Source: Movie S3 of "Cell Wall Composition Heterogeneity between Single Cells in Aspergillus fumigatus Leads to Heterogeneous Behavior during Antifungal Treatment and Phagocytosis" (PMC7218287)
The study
The authors measure how much the cell walls of genetically identical conidia (asexual spores) differ from cell to cell, and ask whether individual cells behave differently under an antifungal drug and with macrophages.

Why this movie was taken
It is part of the time-lapse confocal experiment following single conidia in liquid minimal medium with 0.5 µg/ml caspofungin, a drug that targets cell wall synthesis. Strain MFIGRag29 expresses the red fluorescent protein Katushka in the cytosol; a compartment that lyses loses this fluorescence. Calcofluor White (25 nM), which labels chitin in the wall, was also in the medium. The movie is a single greyscale panel following one germling (a germinated conidium); it is probably the Katushka channel, but neither the caption nor the frames say so. Z-stacks were taken about every 30 min, with imaging beginning about 1 h after immersion in the medium. The frames shown carry no clock or scale bar, and the movie's exact start time is not given.

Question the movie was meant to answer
What happens to this individual cell over time in caspofungin, in its shape, growth and fluorescence?

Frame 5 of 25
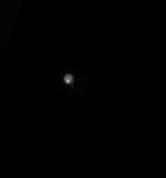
The cell is still a compact, unpolarised conidium with an intact cytoplasm. Its signal, probably cytosolic Katushka, fills one small rounded body with no germ tube; its ragged lower edge borders a patch that seems to have been blanked out, probably to hide a neighbouring cell, so it is not an outgrowth. Retained fluorescent protein argues that the plasma membrane is holding, and the slightly uneven signal inside may reflect organelles or vacuoles that exclude it. The four frames before this one show no cell, and the spore then appears at full brightness in one step; that fits a spore drifting into view or hidden until now better than a spore switching on its reporter.

In A. fumigatus generally, a conidium in nutrient medium takes up water, swells evenly, then picks a site and pushes out a germ tube. Turgor drives that expansion, while secretory vesicles deliver wall material and synthases to the tip. There, β-1,3-glucan synthase (Fks1) spins out the glucan that, cross-linked to chitin, lets the new wall bear the pressure. Caspofungin inhibits Fks1, so the danger should be greatest where wall is being built: the tip may burst, slow or branch. Cells can compensate with extra chitin, and septa can seal off a lysed compartment so its neighbours survive.

The experiment therefore asks whether this individual can polarise and extend despite the drug, and whether any compartment empties. No growth or drug injury can be judged from this frame alone: a cell with little new wall has offered caspofungin little to weaken.

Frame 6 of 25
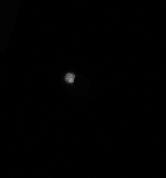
The conidium is still unpolarised and holding its cytoplasm. Its signal (probably Katushka) remains confined to one rounded body, with no sign of the abrupt loss that lysis would cause. No process extends from it; the straight, ragged side is where the blanked patch cuts into the cell's edge.

The body is slightly broader, by something under a tenth, and more evenly filled, as continued isotropic swelling would produce: water uptake stretches the wall while new material is inserted all around the cell. However, the difference is close to one frame's uncertainty, and a small shift in focus or rotation of the cell could do the same, so swelling is only a possibility here.

If each frame is one time point, about 30 min passed without lysis or visible polarisation. That does not yet indicate resistance to caspofungin or arrest by it, since untreated conidia also spend hours in this phase before germinating.

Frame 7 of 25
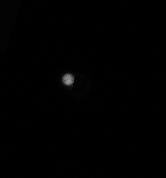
The conidium is probably swelling isotropically: its body is rounder and roughly 15% wider than one frame ago, continuing the slight broadening suspected earlier. This strengthens the case for swelling, although a focus change could still account for part of it. If the cell is close to spherical, that widening means about half as much volume again.

Water uptake alone would dilute a cytosolic protein, yet the signal is at least as bright as before and its total has risen by about 40%. If this is Katushka, the cell is probably still making protein as it enlarges, as expected of a spore leaving dormancy, and its membrane remains intact.

Swelling also makes the wall cover more surface, so inserting new material around the cell would now begin to expose it to Fks1 inhibition. The even outline shows no local bulge or rupture. The faint haze beside the body is the blanked patch, not cytoplasm, so polarised growth is not yet established.

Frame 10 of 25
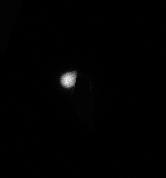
The conidium has kept swelling and now appears to be breaking symmetry, with a short, blunt projection on one side that probably marks the start of a germ tube. The body widened steadily before this, by about 30% over the interval; if it is near-spherical, its volume roughly doubled, although its increasing brightness may exaggerate the width. Such consistent growth makes a focus change an unlikely explanation for the swelling.

The signal rose as the cell enlarged, so if this is Katushka, synthesis is outpacing dilution and the membrane remains sealed. Caspofungin has therefore not stopped expansion or protein production here.

The projection points away from the blanked patch, so it is not a product of that cut edge. The patch itself has grown longer since frame 7, perhaps because a neighbour hidden beneath it is germinating too. At the projection, polarity proteins and actin are probably focusing vesicle delivery, concentrating new wall where Fks1 inhibition matters most. A weakened wall bulging under turgor could look the same; sustained extension would favour germination.

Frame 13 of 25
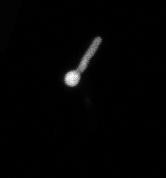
The conidium has germinated and switched from swelling all around to growing at one tip. The projection has become a straight germ tube, lengthening fairly steadily by about 0.7–0.9 body diameters per frame to roughly 2.5–2.9 body diameters, while the spore body hardly widens. Its even width and narrow, rounded end argue against the earlier alternative of a weakened wall bulging under turgor.

Actin-guided vesicles are probably concentrating wall synthesis at this tip. The tube must therefore have built much of its wall with caspofungin present, perhaps through residual glucan synthesis and extra chitin, although neither is visible here. Growth is probably slowed: two germlings in the study's untreated control movie accelerated to about 1.6–2.5 body diameters per frame by this length, whereas this tube did not speed up. The comparison assumes the same frame interval.

Signal filling the tube's interior fits cytosolic Katushka, and its retention shows no lysis. The tube is dimmer partly because it is thinner; the body staying bright as cytoplasm expands suggests continued protein synthesis. A dim, narrow neck at the tube's base could be a developing septum, but this signal cannot confirm one. The blanked patch is gone, leaving only a faint streak beside the cell; it may be the remains of a neighbour that lysed, and it is not part of this germling.

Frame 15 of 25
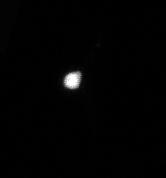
The germ tube has almost certainly lysed, while the spore body behind it survived. Nearly all of the tube's signal vanished between frames 13 and 14, leaving only a faint trail and a speck near the former tip, and it is still gone now. That fits sudden loss of cytosolic Katushka through a ruptured wall and membrane; turgor probably burst a wall weakened by glucan loss, though the rupture itself was not captured. A focus shift is unlikely, because the body stays bright and the tube does not return. The tube's regular shape at frame 13 was therefore no guarantee of a sound wall.

The spore retains its signal, even brightens, and ends in a blunt point at the former neck. A barrier there must have stopped its cytoplasm draining, which makes the suspected septum more likely: in other work, A. fumigatus germlings without septa lost all fluorescence once lysed in caspofungin [PMC12884456]. Woronin bodies plug septal pores after damage, and strains lacking them are more sensitive to caspofungin [PMC5345055]; probably one did so here. The brightening suggests a living compartment still making protein, with no clear regrowth yet.

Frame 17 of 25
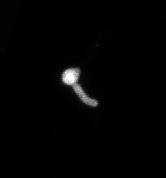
The surviving spore compartment has regrown, sending out a second germ tube roughly 100° away from its dead first one. The new tube reaches about one body diameter within a frame interval and about 1.8 a frame later, matching or slightly exceeding the first tube's pace. Tip growth needs turgor, so the barrier at the old neck must be holding pressure as well as cytoplasm. This is the best evidence yet that the spore is alive, and the first tube staying dark supports lysis.

Polarity proteins have probably set up a fresh site, redirecting vesicles and wall synthesis there. The tube is even in width but curves as it lengthens, so its tip has reoriented without bursting; the cause of the turn is unclear.

The body's margin and old stub are slightly dimmer, but the cell's total signal has risen by more than half in two frames, almost all of it in the new tube. If this is Katushka, synthesis is therefore keeping the growing cytoplasm filled rather than the spore draining into its tube. Recovery is not resistance: this new wall faces the same drug, and the first tube also looked sound before it burst.

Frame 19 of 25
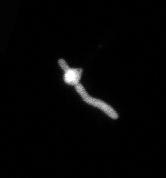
The spore compartment has opened a third growth site, sending out a new germ tube almost directly opposite the surviving second one. This tube was absent a frame earlier and is already about 0.7–0.8 body diameters long, so it emerged at roughly the living tube's pace. In Aspergillus generally, a later germ tube often arises opposite the first; here the live tube may be setting that axis, with polarity proteins supplying two tips.

The second tube meanwhile lengthened steadily by about 0.7 body diameters per frame to roughly 3.1, slightly longer than the first tube when last measured, at frame 13. It bent again without losing signal. Its distal part is about a tenth wider, which could reflect normal maturation or a yielding wall.

The body's core has stayed bright while both tubes fill, and the cell's total signal rose by another half or so over these two frames, so protein synthesis is keeping up with growth. The old stub stays dim and shows no regrowth, consistent with a seal still in place there.

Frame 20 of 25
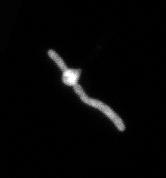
The spore compartment is now feeding two growing tips at once, with neither visibly starving the other. The third tube gained about 0.8 body diameters, reaching roughly 1.5, while the second gained a similar length to reach about 4. Total elongation has therefore roughly doubled since the second tube grew alone, so the supply of vesicles and membrane was probably not what limited its pace.

The second tube's older bend has stayed in place relative to the body, with the new length added beyond it, as expected of tip growth. Its wider stretch has not ballooned, and the tip ahead of it is no wider, weakening the idea of a yielding wall.

The body is essentially as bright as a frame ago, and the cell's total signal rose by about a quarter as the tubes lengthened. If this is Katushka, the spore is making enough to fill both tubes without emptying itself. Both tubes retain signal, and the old stub shows no regrowth: caspofungin has not lysed either new tube so far.

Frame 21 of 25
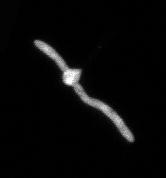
Both germ tubes are still growing and intact, and the younger one has caught up in pace. The third tube gained about 0.9 body diameters, reaching roughly 2.5, while the second gained about 0.8 to reach about 4.7. The spore compartment is thus driving two tips without an obvious trade-off, so vesicle delivery and turgor are keeping up with both.

The third tube has veered as it lengthened, as the second did, so its polarity site has probably shifted across the apex. Both tubes have smoothly rounded ends, as expected when wall insertion is concentrated at the apex, and neither shows a local bulge.

The tubes are at least as bright despite their larger volume, and the cell's total signal rose by about 30%, so if this is Katushka, synthesis still matches growth. The old stub has brightened again. The third tube is now nearly as long as the first was when last measured before lysis, so its survival is not yet assured.

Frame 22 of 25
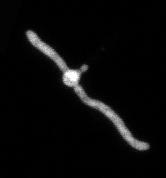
The spore compartment has probably begun regrowing through the site of its lost first tube. From the old stub, a dim, narrow process with a slightly wider, rounded end now reaches about half a body diameter further, aimed along the dead tube's faint remains. Frame 21's brightening of the stub may have been the first sign.

The old seal need not have failed. After caspofungin lyses a tip, Aspergillus can start a new hypha at the plugged septum and grow it inside the dead one's empty wall [PMC8376064]. That would explain the direction, and confinement at the old neck could explain the thin base. Cytoplasm leaking past a failing plug is the alternative, but the compact end and the bright spore body favour a membrane-bound outgrowth; further extension would settle it.

The other two tubes kept growing intact, the second by about one body diameter and the third by about 0.7. The second turned sharply at its tip, so its growth site has shifted again without lysis. The third is now longer than the first was when last measured.

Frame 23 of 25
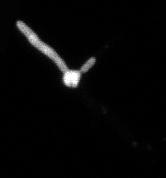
The second germ tube has almost certainly lysed, while the spore compartment has sealed itself off a second time. All five and a half or so body diameters of tube lost their signal within one frame interval, leaving only a faint outline and a few specks along its path and around the former tip. A focus shift would not darken one tube and spare the rest, so turgor probably burst a weakened wall, though where is not visible. Its long, regular growth and earlier bends without damage were therefore no guarantee of safety. Loss right back to the body suggests a plugged basal septum, probably by Woronin bodies; the body is slightly brighter than before.

Growth continues on both surviving sides: the third tube gained about 0.8 body diameters, so turgor has held or quickly recovered. The process from the old stub lengthened to roughly 1.3 body diameters, fairly even in width beyond its narrow neck and along the dead tube's line. That makes leakage unlikely and strengthens the case for regrowth, probably inside the empty wall.

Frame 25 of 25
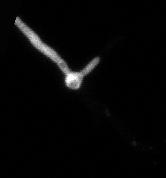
The spore compartment survives to the end of the movie, but growth has slowed since the second tube lysed. The regrown process gained only about 0.1–0.2 body diameters over two frames, against about 0.6 in the one before, and the third tube gained under 0.2 by frame 24, against about 0.8. In the last frame the third tube's squared-off tip is cut by a blanked corner of the recording, so its final length is unknown. Neither outgrowth is measurably thinner, so the frames do not show a collapse of turgor; a smaller pressure drop or an interrupted supply of wall material could each slow the tips.

The body is dimmer and shows dark patches that change position, with another near the third tube's base; these are probably vacuoles excluding Katushka. They need not be a stress response: the spore bodies of two untreated germlings in the control movie also develop dark patches and dim as their tubes lengthen. The signal elsewhere is retained, so neither outgrowth has lysed. This cell has lost its tubes one at a time, probably to caspofungin, while sealing and repolarisation kept the spore compartment alive.

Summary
A germling's turgor pushes its wall outward while vesicles deliver wall material to the tip. Caspofungin weakens that new wall by inhibiting glucan synthase. Times assume one frame per 30 min, unconfirmed because there is no clock; frames 1–4 show no cell.

The conidium swelled through frames 5–10, then polarised around frame 10, about 2.5 h after frame 5. Its first germ tube reached at least 2.5 body diameters by frame 13 but had lost its signal, and almost certainly lysed, by frame 14 (about 4.5 h). The spore compartment stayed bright, probably sealed at a septum, and had sent out a second tube by frame 16 (about 5.5 h) and a third, opposite it, by frame 19. A process emerged from the old stub at frame 22. At frame 23 (about 9 h) the second tube, some five and a half diameters long, went dark. The spore sealed again, and two outgrowths remained at frame 25 (about 10 h), growing slowly.

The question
The movie answers this clearly for shape, growth and fluorescence, and partly for mechanism. This cell germinated in caspofungin, lost two germ tubes in succession (frames 14 and 23), and repolarised after the first loss (second tube at frame 16, third at 19, stub regrowth at 22). The spore compartment kept its signal throughout, and the cell's total signal rose strongly between the losses, so the cell was injured repeatedly but not killed by the end. Its later fate is unknown. Lysis is inferred from abrupt signal loss, which fits cytosolic Katushka, though the channel is unconfirmed. Rupture, septa and plugs were not seen. Two untreated germlings in the control movie grew tubes about twice as fast, to five or six diameters, without lysis; that supports a drug effect, but the control ends at frame 12, before this cell's first loss. Other caspofungin-treated cells in the sister movies eventually lost all signal, so survival differed between individuals, in a very small sample.

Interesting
1. The process from the old stub follows the first tube's faint remains, which continue beyond it at frame 25. Those remains had swung by roughly 15° since lysis, and the process follows their new line. The spore may be growing a new hypha inside the dead wall, as reported after caspofungin lysis [PMC8376064, PMC12884456]. Moderately confident. Wall staining alongside Katushka, then electron microscopy, could show two nested walls.

2. Both tubes darkened back to the spore body, which survived. A basal septum, plugged by Woronin bodies, may make the spore a protected reserve for regrowth; A. fumigatus without septa or without Woronin bodies copes worse with these drugs [PMC8376064, PMC5345055]. Confident about the compartment boundary, less so about the plug. Imaging labelled septa and Woronin bodies in germlings, with mutants lacking either, would tell.

3. After the second lysis the regrown process, and at frame 24 the third tube, slowed, and dark patches appeared in the body. The slowing might reflect partly lost turgor or interrupted supply. The patches are probably vacuoles and may be normal maturation, since untreated spore bodies show them too. Low confidence, from few frames and with the third tube's final tip cut off. A vacuole dye, a wider field and osmotic support could separate these possibilities.

